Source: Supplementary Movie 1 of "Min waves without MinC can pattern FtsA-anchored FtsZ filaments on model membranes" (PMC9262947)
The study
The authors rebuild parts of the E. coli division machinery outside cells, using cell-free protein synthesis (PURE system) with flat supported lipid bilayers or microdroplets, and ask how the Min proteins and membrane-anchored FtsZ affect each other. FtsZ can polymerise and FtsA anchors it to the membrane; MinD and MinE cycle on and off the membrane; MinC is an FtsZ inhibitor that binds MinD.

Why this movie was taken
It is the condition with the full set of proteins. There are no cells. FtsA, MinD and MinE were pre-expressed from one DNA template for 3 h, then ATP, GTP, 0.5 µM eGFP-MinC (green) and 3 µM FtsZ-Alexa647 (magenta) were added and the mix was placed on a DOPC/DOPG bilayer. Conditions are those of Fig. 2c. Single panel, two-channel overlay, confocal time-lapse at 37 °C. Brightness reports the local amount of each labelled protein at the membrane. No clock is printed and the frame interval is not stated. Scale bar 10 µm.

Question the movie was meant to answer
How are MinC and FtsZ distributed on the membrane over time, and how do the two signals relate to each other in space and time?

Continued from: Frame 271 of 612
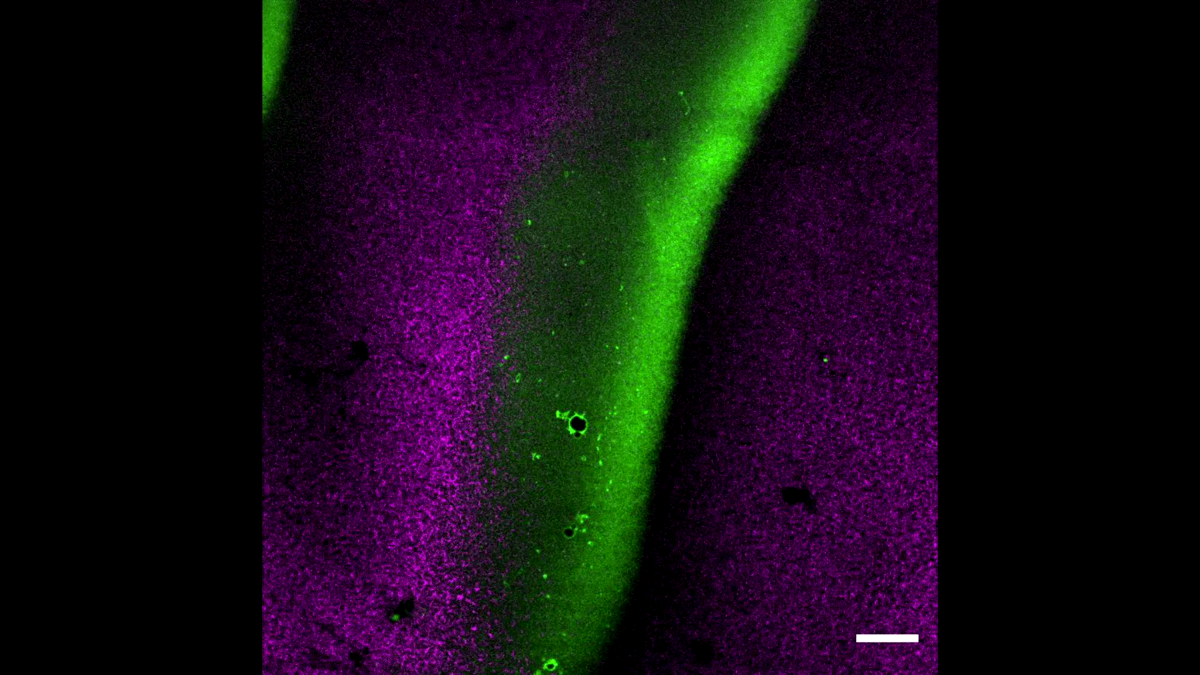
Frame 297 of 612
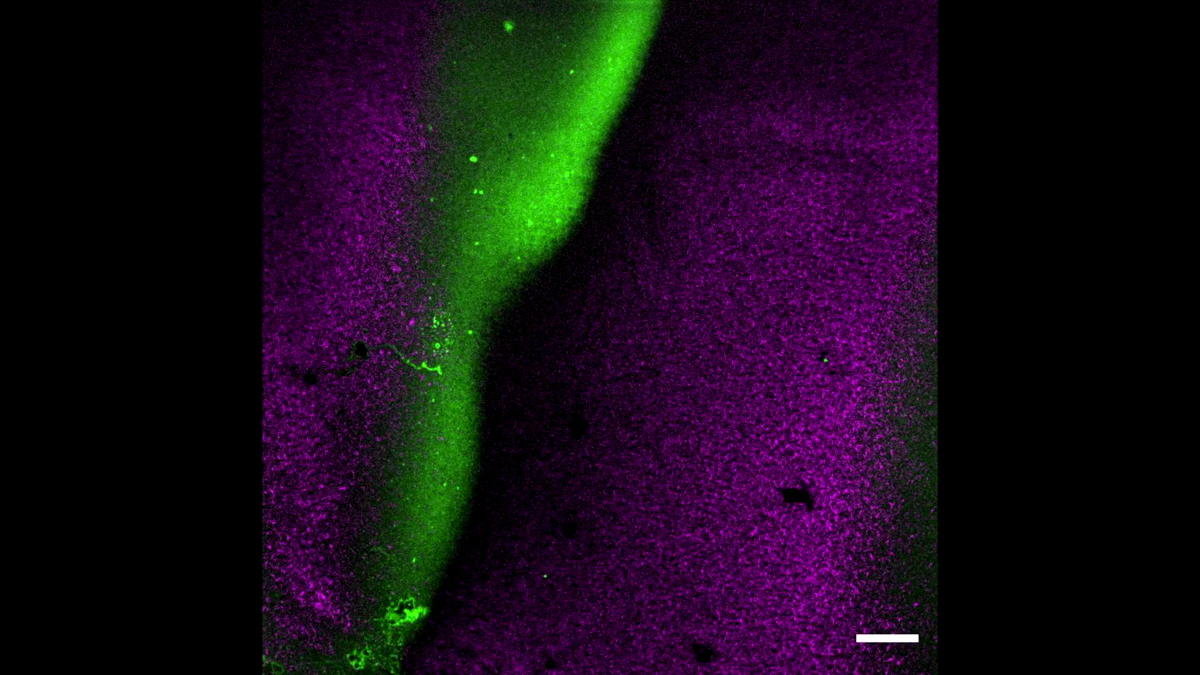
The third Min wave loses its even profile because release speeds up in one part and slows in another. At mid-field its rear gains about 33 µm in 26 frames, fastest at the end, while the front gains only about 12 µm; the MinC zone there narrows to roughly 10 µm. Higher up, the rear slows and a MinC-rich bulge lingers, like the one seen on the second wave. Probably MinE-driven release outruns MinD binding in the thin part, while more bound MinD delays it in the bulge.

FtsZ recovery follows local timing: the bare strip is about 17 µm wide behind the fast part but nearer 10 µm behind the bulge. Farther back FtsZ is denser, and faint MinC now appears beyond it, probably a fourth wave. FtsZ has also refilled the second wave's wake.

The large defect's MinC rim is now dark, while rims and a thread at the third front light up. The isolated spot stays lit amid dense FtsZ, supporting trapped MinC.

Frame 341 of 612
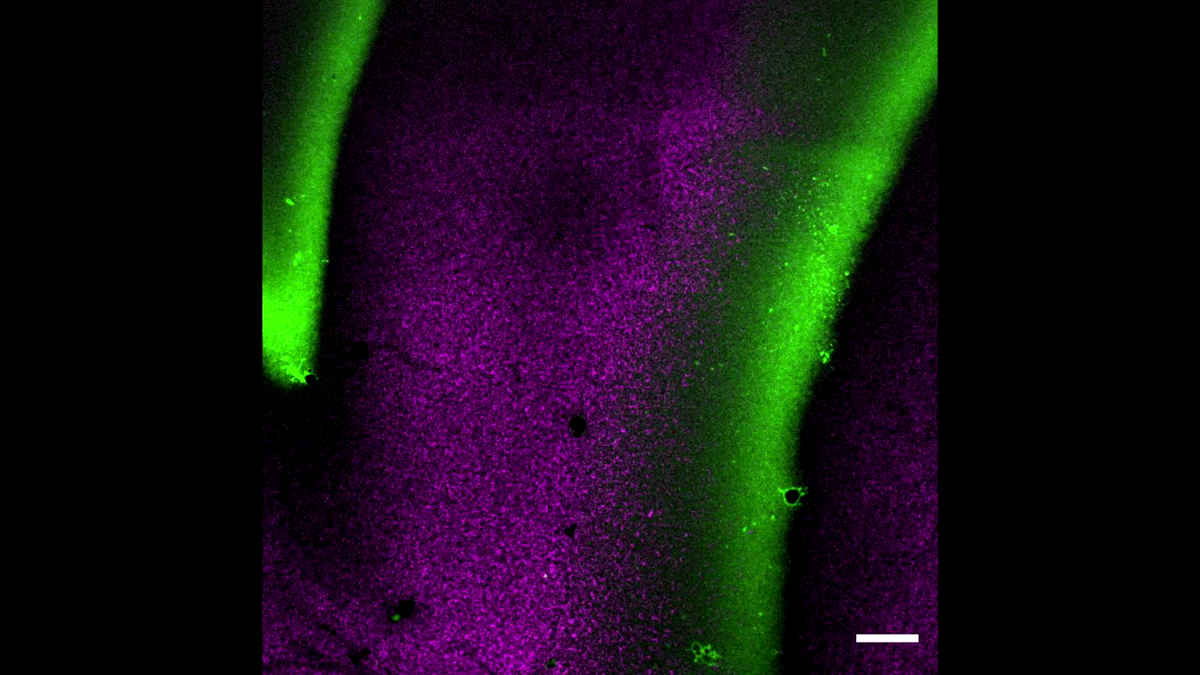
The Min system corrects its uneven third wave and starts its fourth cycle. The MinC bulge detaches: there the rear gains about 42 µm in 44 frames, against 27 µm at mid-field, so the edge smooths. The thin part slowed, as earlier waves did at the same place, perhaps because the membrane ahead had recovered less. The third wave also fuses with an opposing front, and its MinC-rich closed end then retreats about 40 µm in 26 frames, nearly three times as fast as the rear beside it. This exceeds the earlier twofold ratio, so the speed of the zip probably depends on the angle between the rears. The fourth wave follows 82–87 µm behind, and the pattern seen at frame 247 has taken about 94 frames to return, so the cycle is slowing slightly.

FtsZ rebuilds between the waves but lags the closed end by over 20 µm, again about 12 frames. It stays thin near the former bulge, beyond that lag.

MinC lights threads and rims as waves pass, then leaves. One thread remains as an FtsZ-poor trace, and a lit spot persists at a cleared defect, probably trapped MinC.

The straight step in MinC recurs at the same height, alongside stationary FtsZ edges. FtsZ is denser where MinC is dimmer, which favours a local membrane difference over uneven illumination.

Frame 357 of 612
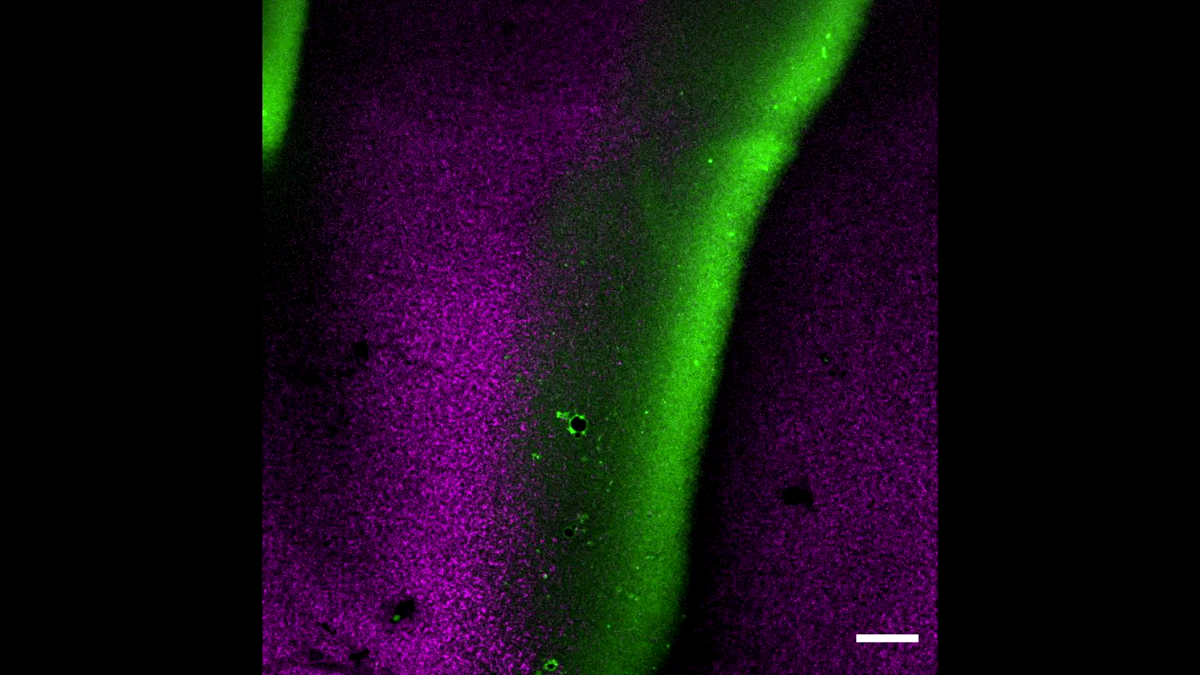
The fourth Min wave keeps its pace, its rear gaining 16–18 µm in 16 frames, but MinD–MinC binding ahead spreads unevenly. The edge of FtsZ retreats furthest, nearly 30 µm, in the upper patch where FtsZ had stayed thin, as dim MinC moves in, against about 16 µm lower down. The third wave spread similarly there, so this membrane may favour Min binding. The FtsZ-rich strip between waves narrows accordingly.

The third wave's closed end exits after retreating about 36 µm, roughly twice a single rear's speed. FtsZ is only beginning to return some 30 µm behind it, again about 14 frames.

Defects follow the same cycle. One gains a MinC rim as FtsZ thins around it, while another, lit at the previous rear, is dark and already outlined by FtsZ. The flower-like cluster and most upper-band puncta have cleared. The isolated spot within recovered FtsZ is still visible but much fainter than after the third wave, so the amount of MinC retained there differs from wave to wave.

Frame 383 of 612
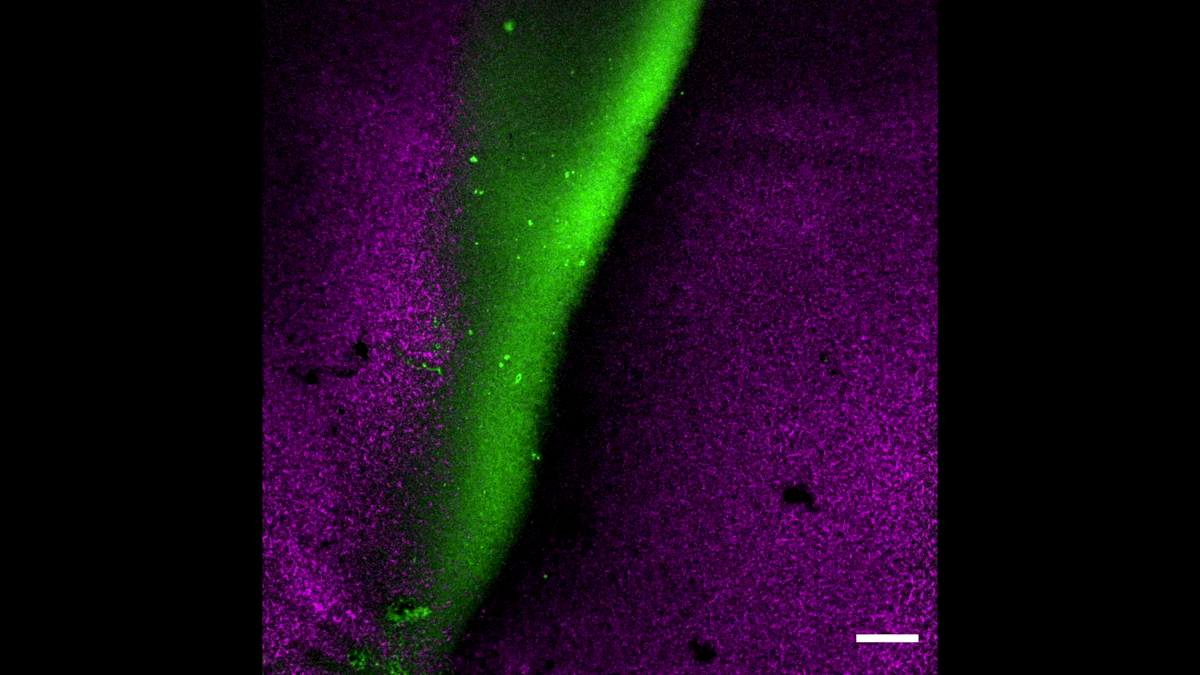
The fourth Min wave narrows as MinD–MinC release outruns binding ahead. At mid-field the rear gains about 27 µm in 26 frames, while the front gains only 13–16 µm; in the upper field both gain about 24–28 µm. The rear moves steadily along most of its length, near 1 µm per frame, and only its middle and lower parts quicken slightly at the end, to about 10 µm per 8 frames, where earlier waves also ran faster. The bare strip behind it widens lower down, which fits a faster rear with a fixed FtsZ reassembly lag.

FtsZ ahead keeps thinning under dim MinC. Far behind, it has become denser and looks mesh-like, probably bundled polymers, with no fifth front visible yet.

Defects follow the wave. A large hole's MinC rim is bright as the rear arrives and dark soon after, while a thread that was an FtsZ-poor trace and clusters near the lower front light up. The isolated spot in recovered FtsZ stays faint but has not dimmed further, so the little MinC it kept from the last wave is probably held there and not slowly leaving.

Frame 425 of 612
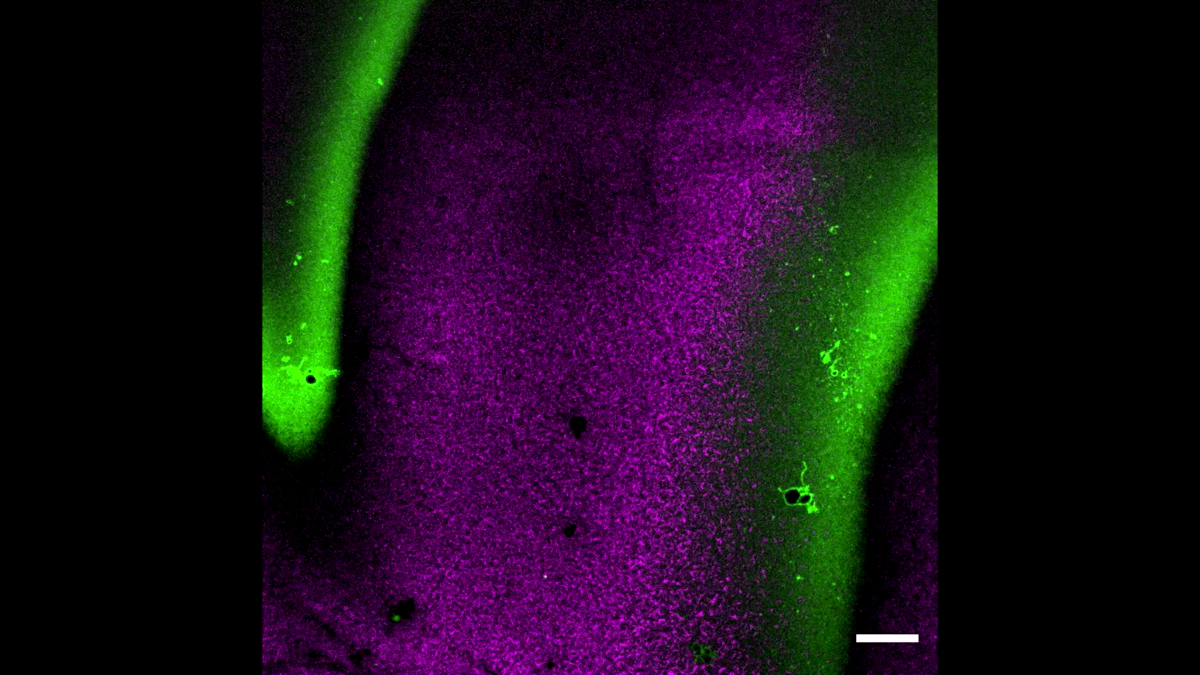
The fourth Min wave completes its cycle as a fifth enters about 93 µm behind. The mid-field rear gains about 36 µm in 42 frames. Higher up, MinC lingers in a bulge, which then detaches along its length: that part of the rear gains about 25 µm in 18 frames, roughly 1.4 µm per frame, straightening the edge. Probably dense bound MinD delays MinE-driven release until it collapses. The same place has held a bulge in earlier waves, so something local to the membrane may set it.

The fourth wave fuses with an opposing front, FtsZ in the wedge is lost, and the MinC-rich closed end retreats about 28 µm in 16 frames, against 9–10 µm for the adjacent rear. The ratio is again nearer three than two, as expected if a zip's speed depends on its angle.

FtsZ stays thin where the bulge sat, over 20 frames after MinC left, although membrane cleared later is already denser. Time since release thus cannot fully set recovery. Elsewhere FtsZ rebuilds until dim MinC from the fifth wave erodes it, and defect rims light there while the crossed thread becomes an FtsZ-poor trace.

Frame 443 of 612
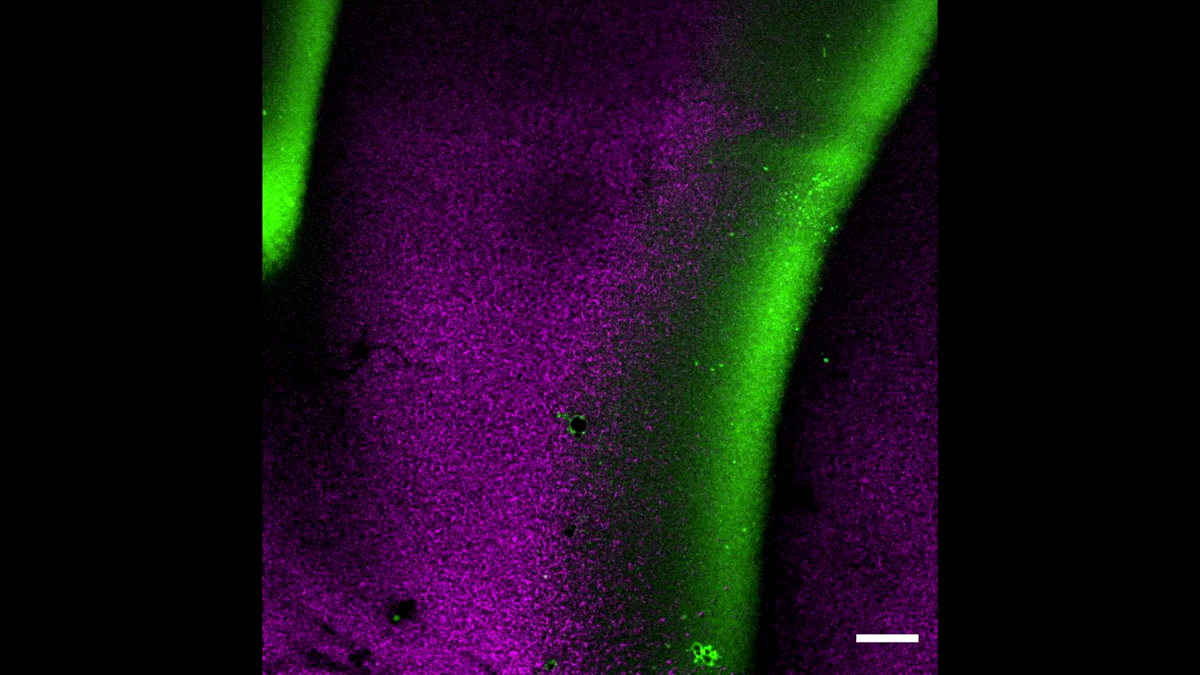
The Min system carries its fifth wave deeper into the recovered FtsZ layer. At mid-field the dim front and the dense rear both gain about 18 µm in 18 frames, so MinD–MinC binding ahead and release behind are balanced. Lower down, the front gains roughly 20–24 µm against 15–17 µm for the rear, so the MinC zone widens there as FtsZ thins inside it. The fourth wave's closed end retreats about 29 µm and is leaving the field.

The waves keep a steady pace, near 1 µm per frame at the rear, while the closed end again moves faster than any single rear.

FtsZ still reassembles behind both waves, returning about 6–7 µm behind the fifth rear. MinC on the large hole and its thread stays bright until the rear arrives, then disappears; the neighbouring cluster leaves one lit spot, much brighter than after the fourth wave. Ahead, another hole gains a MinC rim while FtsZ remains beside it, again suggesting early Min binding there.

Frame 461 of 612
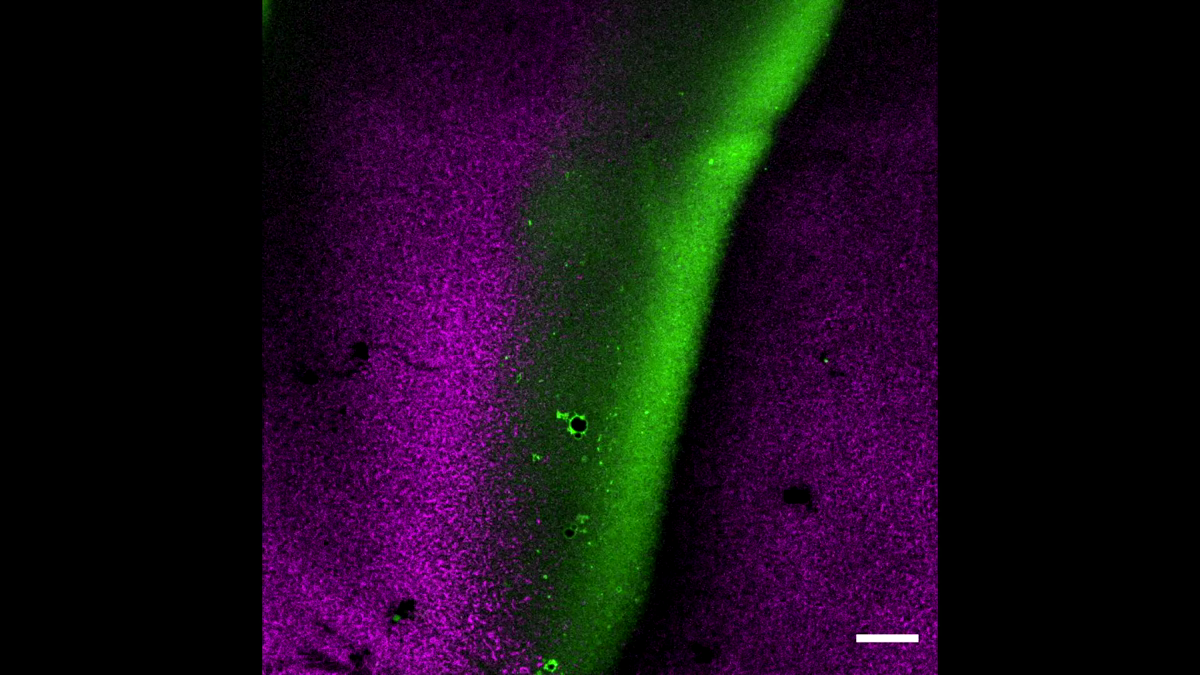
The fifth Min wave keeps moving at a steady pace, but MinD–MinC binding ahead is again uneven. The rear gains 15–18 µm along most of its length. The edge of FtsZ ahead retreats about 30 µm in the upper field and only about 12–14 µm lower down, so the MinC zone widens above and narrows below.

The fast advance takes in a round patch where FtsZ is always sparse between waves. FtsZ there was at its highest level of this cycle at frame 443, under half that of nearby membrane, just as MinC began to bind; MinC now occupies the patch and FtsZ is nearly gone. The sparse FtsZ was therefore not early loss to an unseen MinC front. Either sparse FtsZ leaves membrane easier for MinD to bind, or a local property of the membrane does both.

The fourth wave has almost left, and FtsZ is refilling its wake, outlining another defect. Behind the fifth rear, the bright lower cluster is now a dark hole. Ahead, two holes brighten with MinC as FtsZ disappears around them, while one spot stays lit amid recovering FtsZ with little dimming, again consistent with trapped MinC.

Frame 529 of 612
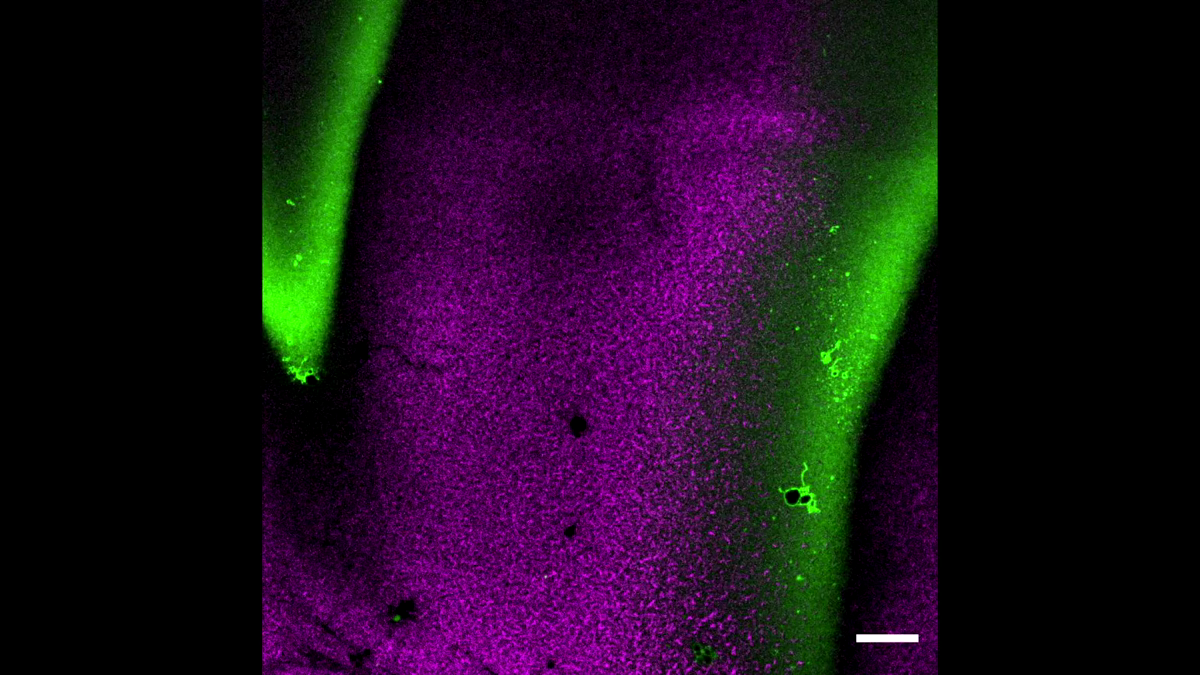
The Min system finishes its fifth cycle as a sixth wave enters about 93 µm behind, still eroding FtsZ through its dim front. The fifth rear gains roughly 60 µm at mid-field, then MinC fuses with an opposing front. FtsZ in the wedge is lost, and the MinC-rich closed end retreats about 28 µm in the last 18 frames, well ahead of the single rear beside it.

One membrane site behaves differently. The round patch that bound MinC early also held MinC longer: a bulge formed there as the rear below cleared, then detached. FtsZ remains thinner there over 30 frames later, although membrane nearer the wave has already recovered. Higher MinC with lower FtsZ argues against optical shading, which should dim both. Local lipid composition or damage probably favours Min binding or hinders FtsA anchoring, although bleaching of FtsZ remains possible.

At defects, a hole and thread now carry MinC in the sixth flank, while the thread lit during the fifth wave is again an FtsZ-poor trace.

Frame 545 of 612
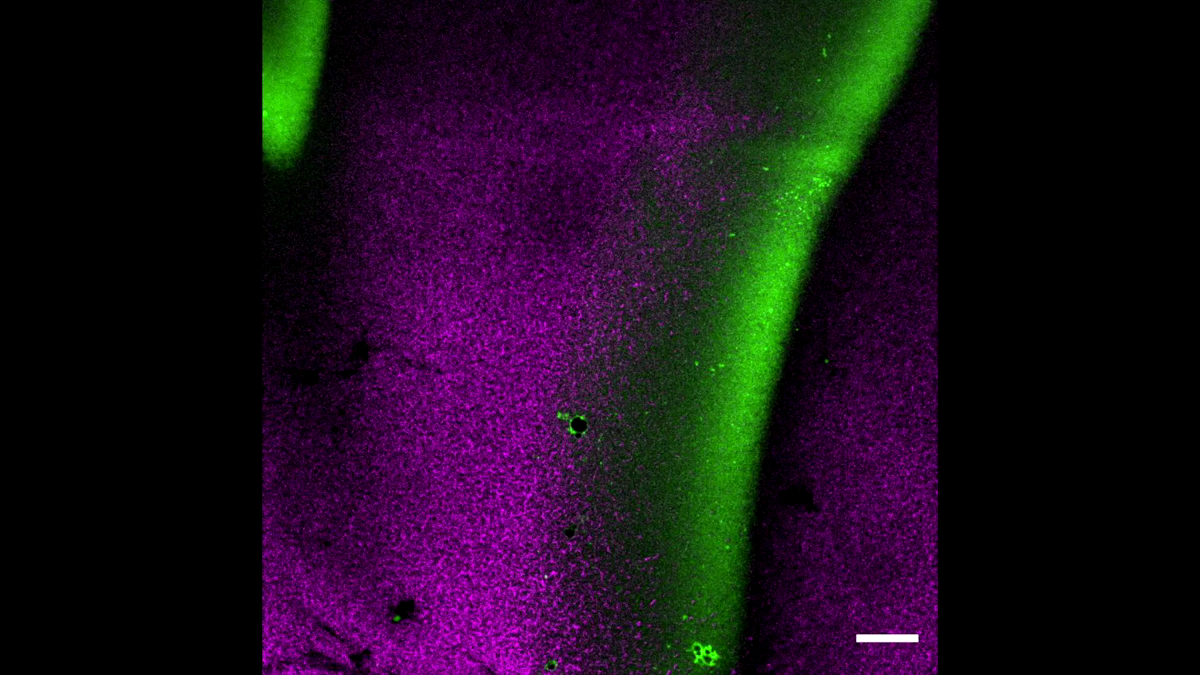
The sixth Min wave keeps both its release and its spread. The rear gains 15–18 µm over its mid and lower length, near 1 µm per frame, and the dim front and the edge of FtsZ retreat about 17–22 µm along the whole visible length. MinD–MinC binding therefore slightly outpaces release, and here the front is even. Most of this advance crosses membrane that held dense FtsZ at frame 529; the front is only now nearing the round patch where earlier waves ran ahead.

The fifth wave's closed end retreats about 36 µm, far more than a single rear, consistent with an acute-angle zip. FtsZ returns about 25 µm behind it, again roughly 12 frames, and already borders the defect cluster lit at frame 529.

The hole and thread kept MinC until the rear reached them, then went dark. Ahead, another hole gains a MinC rim with FtsZ still beside it. The thin FtsZ patch has yet to recover.

